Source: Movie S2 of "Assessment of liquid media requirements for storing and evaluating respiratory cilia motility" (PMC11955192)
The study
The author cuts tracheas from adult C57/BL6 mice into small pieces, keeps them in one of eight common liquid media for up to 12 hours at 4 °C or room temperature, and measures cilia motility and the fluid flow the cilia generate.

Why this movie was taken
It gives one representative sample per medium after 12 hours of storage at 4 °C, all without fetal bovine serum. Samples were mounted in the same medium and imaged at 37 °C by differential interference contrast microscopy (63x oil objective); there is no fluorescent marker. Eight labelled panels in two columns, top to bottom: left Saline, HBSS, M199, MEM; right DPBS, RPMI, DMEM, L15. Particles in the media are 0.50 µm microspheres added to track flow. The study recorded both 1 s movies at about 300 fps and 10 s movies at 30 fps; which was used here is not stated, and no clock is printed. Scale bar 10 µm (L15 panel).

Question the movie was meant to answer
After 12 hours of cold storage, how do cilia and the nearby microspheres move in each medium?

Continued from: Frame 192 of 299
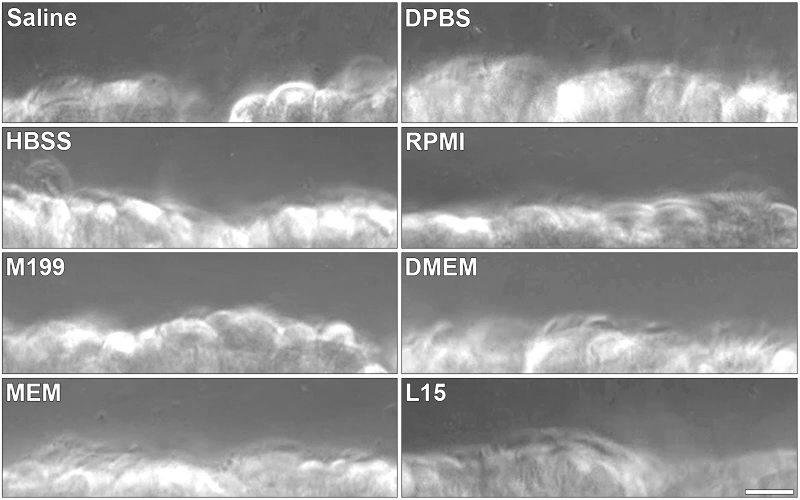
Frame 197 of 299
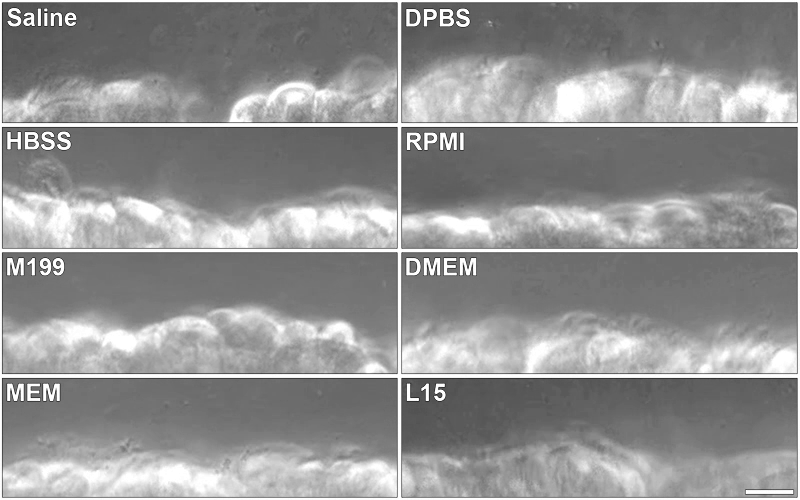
The L15 and DMEM cilia continue stroking out of step with the frame sampling. In L15 the layered arcs break into a ragged peak, re-form as smooth arcs over the crest, and end as a low, hazy fringe, all within five frames. In DMEM the near-side tuft stands upright, drops from view for a frame, then reappears leaning obliquely over the same cells, supporting the rooted, beating tuft I inferred.

In saline, the streaks beside the domes stay in the same place and posture, so most cilia there have probably stopped rather than merely been missed. The small patch on one neighbouring cell still shimmers, so dynein activity may persist in a cell or two. The HBSS far crest lifts its film into a thin arc.

Dark grains become distinct among the MEM cilia on the near side, probably microspheres or debris at the tips, though they may only have come into focus. High above DPBS, microspheres still advance along the tissue at about 0.6 µm per frame, so flow reaches well beyond the cilia.

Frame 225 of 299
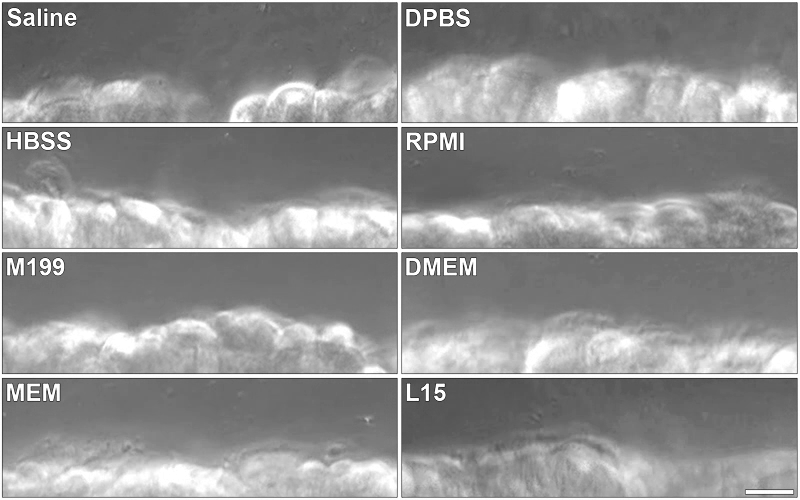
The MEM multiciliated cells now have the clearest sign yet of moving fluid. A bright granular clump high above the tissue advances about 16 µm along the epithelium over the last 14 frames, at a nearly constant pace of about 1.1 µm per frame, and sinks about 4-5 µm toward the surface. Steady travel past still cell bodies is not random jiggling. If the movie runs near 30 fps, this is about 35 µm/s, roughly half the earlier L15 and DMEM pace, but the clump is large and far from the cilia, so drift and settling may contribute and the media cannot be ranked. Near-side grains remain among the cilia meanwhile, so passing fluid does not strip away everything lodged there.

L15 cilia continue from smooth arcs through ragged fringes to a low, layered fringe, and HBSS cilia along the slope lift and flatten. The M199 and saline domes hold their shape, with no sign of progressive swelling or shedding.

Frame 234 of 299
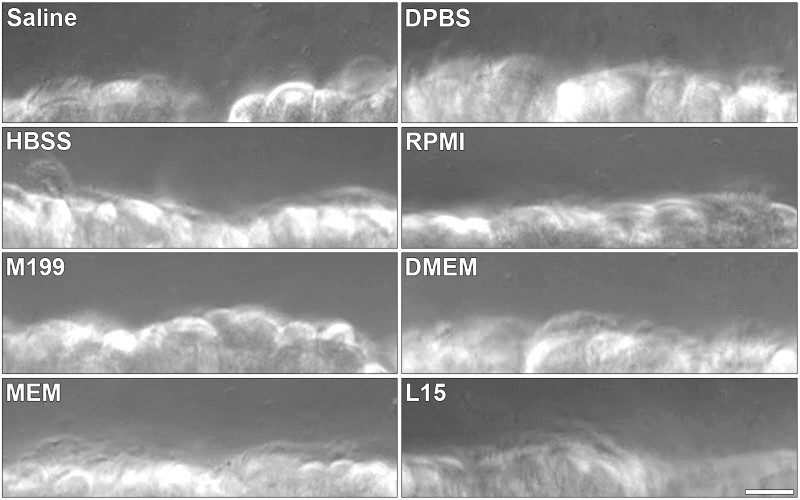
The MEM cilia probably still drive the current that carries the granular clump, which travels on past the far tuft and reaches the edge of view. It covers about 6 µm along the epithelium over these nine frames, a little slower than before, and rises roughly 3 µm away from the surface while the cell bodies stay put. That rise weakens my suggestion that settling drew it downward; fluid deflected by the tissue or far tuft is likelier. Its outline goes from star-like to oblique, so it is probably tumbling, and its position is good to only a micrometre or so.

On the far flank of M199, fine oblique projections beside a fixed dome fan out and fade, supporting retained cilia there, though focus could contribute. RPMI's far fringe goes from a low haze to upright bristles, and L15 cilia pass from smooth arcs to a raised, ragged layer. The saline domes remain fixed, so activity continues without visible decline.

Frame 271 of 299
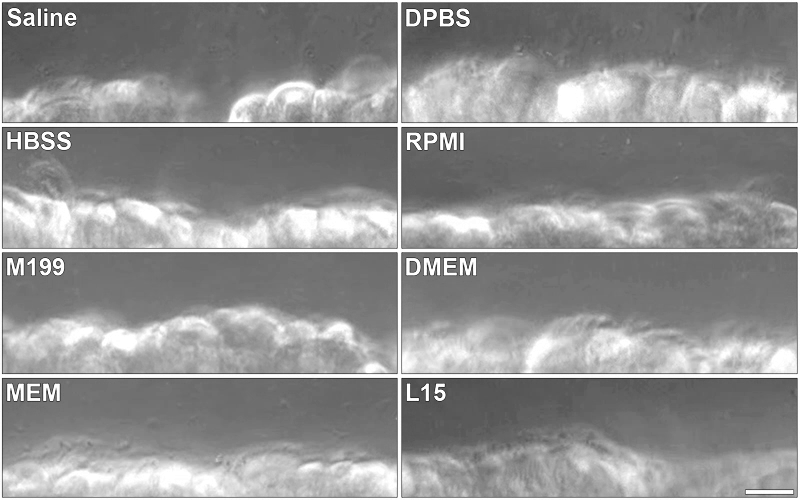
Multiciliated cells in L15 and DMEM keep repeating their strokes, so rewarmed dynein activity still shows no run-down late in the movie. The DMEM crest cilia form smooth loops, break into ragged, leaning streaks, loop again and end as streaks, while the near-side tuft comes and goes above the same cells. L15 cilia likewise pass between arcs and raggedness, ending as a raised fringe dotted with dark specks. These are probably ciliary tips seen nearly end-on, though trapped microspheres could look similar.

In DPBS, granules collect just above the first crest and one advances about 3-4 µm along it over six frames. That is close to the pace of the many microspheres moving the same way above this tissue, so the beating DPBS cilia are probably carrying it. A simple salt solution without glucose therefore still supported directed flow here. Grains again mark the gap between the MEM tufts, fitting retention there. The saline and M199 domes keep their outlines, with no visible new swelling or shedding.

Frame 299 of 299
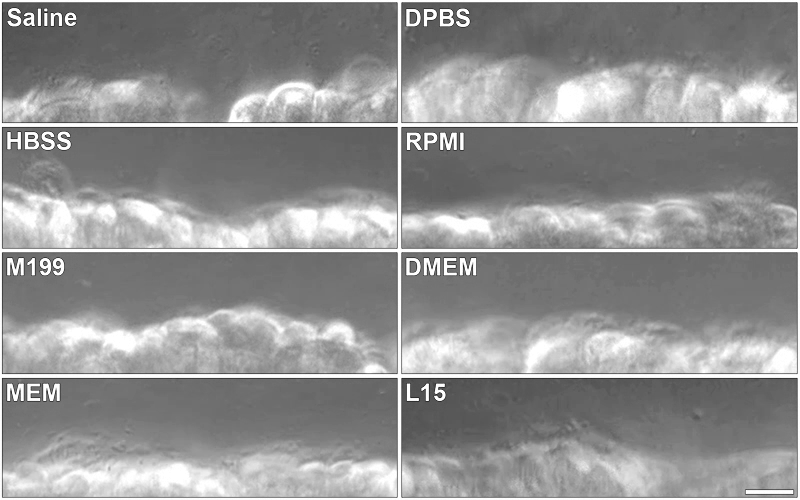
The L15 cilia are still driving a current as the movie ends. A granular body, well above the crest at first, travels about 25 µm past it and along the flank in the last 14 frames. It sinks roughly 6-7 µm, then levels off, and its pace falls from about 2 to 1.5 µm per frame (some 45-60 µm/s if played near 30 fps). Levelling off fits fluid following the tissue better than steady settling, and the slowing fits weaker flow beyond the active crest. The crest cilia beneath pass from dark, smooth arcs to a ragged, raised fringe.

DMEM and MEM cilia keep changing posture. DPBS microspheres still drift along the tissue at about 0.5 µm per frame. In saline the streaks stand as they did at the start beside unchanged domes, one small patch still shimmers, and microspheres go nowhere.

Overall, cilia kept beating and particles kept moving one way along the tissue in seven of the eight samples. In saline most cilia appear stopped and flow is absent. One sample per medium cannot rank the other seven.

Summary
Airway multiciliated cells use ATP-powered axonemal dyneins to bend their cilia, and coordinated strokes push fluid along the epithelium. After cold storage and rewarming, cilia in L15, DMEM, MEM, HBSS, RPMI, DPBS and M199 changed posture from the first frames to frame 299 above nearly stationary cell bodies. L15 cilia alternated between smooth arcs and ragged fringes, and DMEM cilia between loops, streaks and raised tufts; strokes in DPBS and M199 looked smaller or less well focused. Saline differed: its domes and the streaks beside them stayed fixed, and only one patch under 10 µm wide shimmered.

Particles travelled the same way along the tissue in all seven active samples, and some paths bent around it. Typical paces were about 2 µm per frame in L15 and DMEM, 1.6 in HBSS, 0.9 in RPMI, and 0.5-0.6 in DPBS, MEM and M199. Saline microspheres only jiggled. Cilia and fluid moved too far between frames for 300 fps, so the movie probably covers 10 s at 30 fps and flow was roughly 15-65 µm/s. Beat frequency is aliased. I saw no run-down, progressive swelling or new cell detachment.

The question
Mostly answered for these samples. Cilia beat and moved nearby particles in one direction in seven media: DPBS, HBSS, RPMI, M199, DMEM, MEM and L15. Ciliary flow is the likely cause, though bulk drift was not excluded in any one sample. Stored saline showed little beating and no net microsphere travel. In the companion movie of freshly mounted tissue, the saline sample had several moving patches and carried particles, so the failure appeared with storage, in a different piece of tissue. A later study by the same author likewise found few motile cells and no meaningful flow after storage in 0.9% saline at 4 °C (PMC13564408). DPBS, without glucose or amino acids, still gave directed flow. Speeds come from particles of different sizes and heights, with one sample per medium, so the seven active media cannot be ranked.

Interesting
1. HBSS: a rounded body stays attached and moves by only about half a micrometre over the whole movie (frames 1-299), although cilia beat around it and particles pass at about 1.6 µm per frame. It could be an extruding cell, a bleb or firmly stuck debris. Attachment is clear; identity is uncertain. Membrane, acetylated-tubulin and viability stains with focal stacks would distinguish these.

2. MEM: grains rock in the gap between tufts from start to end while a clump passes above (frames 211-234). Mucus or ciliary tips may retain particles despite active beating. Retention at that site is fairly clear, but the individual grains cannot be shown to be the same ones. Fluorescent beads with a mucin stain, before and after washing, would test retention.

3. Saline: cilia-like streaks and domes stay fixed, yet one patch on a neighbouring cell shimmers throughout. Storage without potassium, calcium, buffer or fuel may have stopped most ciliated cells while sparing a few. The contrast is clear; whether the streaks are arrested cilia, and whether the patch is a beating cell out of focus, is not. Imaging the same cells before and after storage, with ciliary and membrane-integrity markers, and then adding potassium or glucose, would separate these.

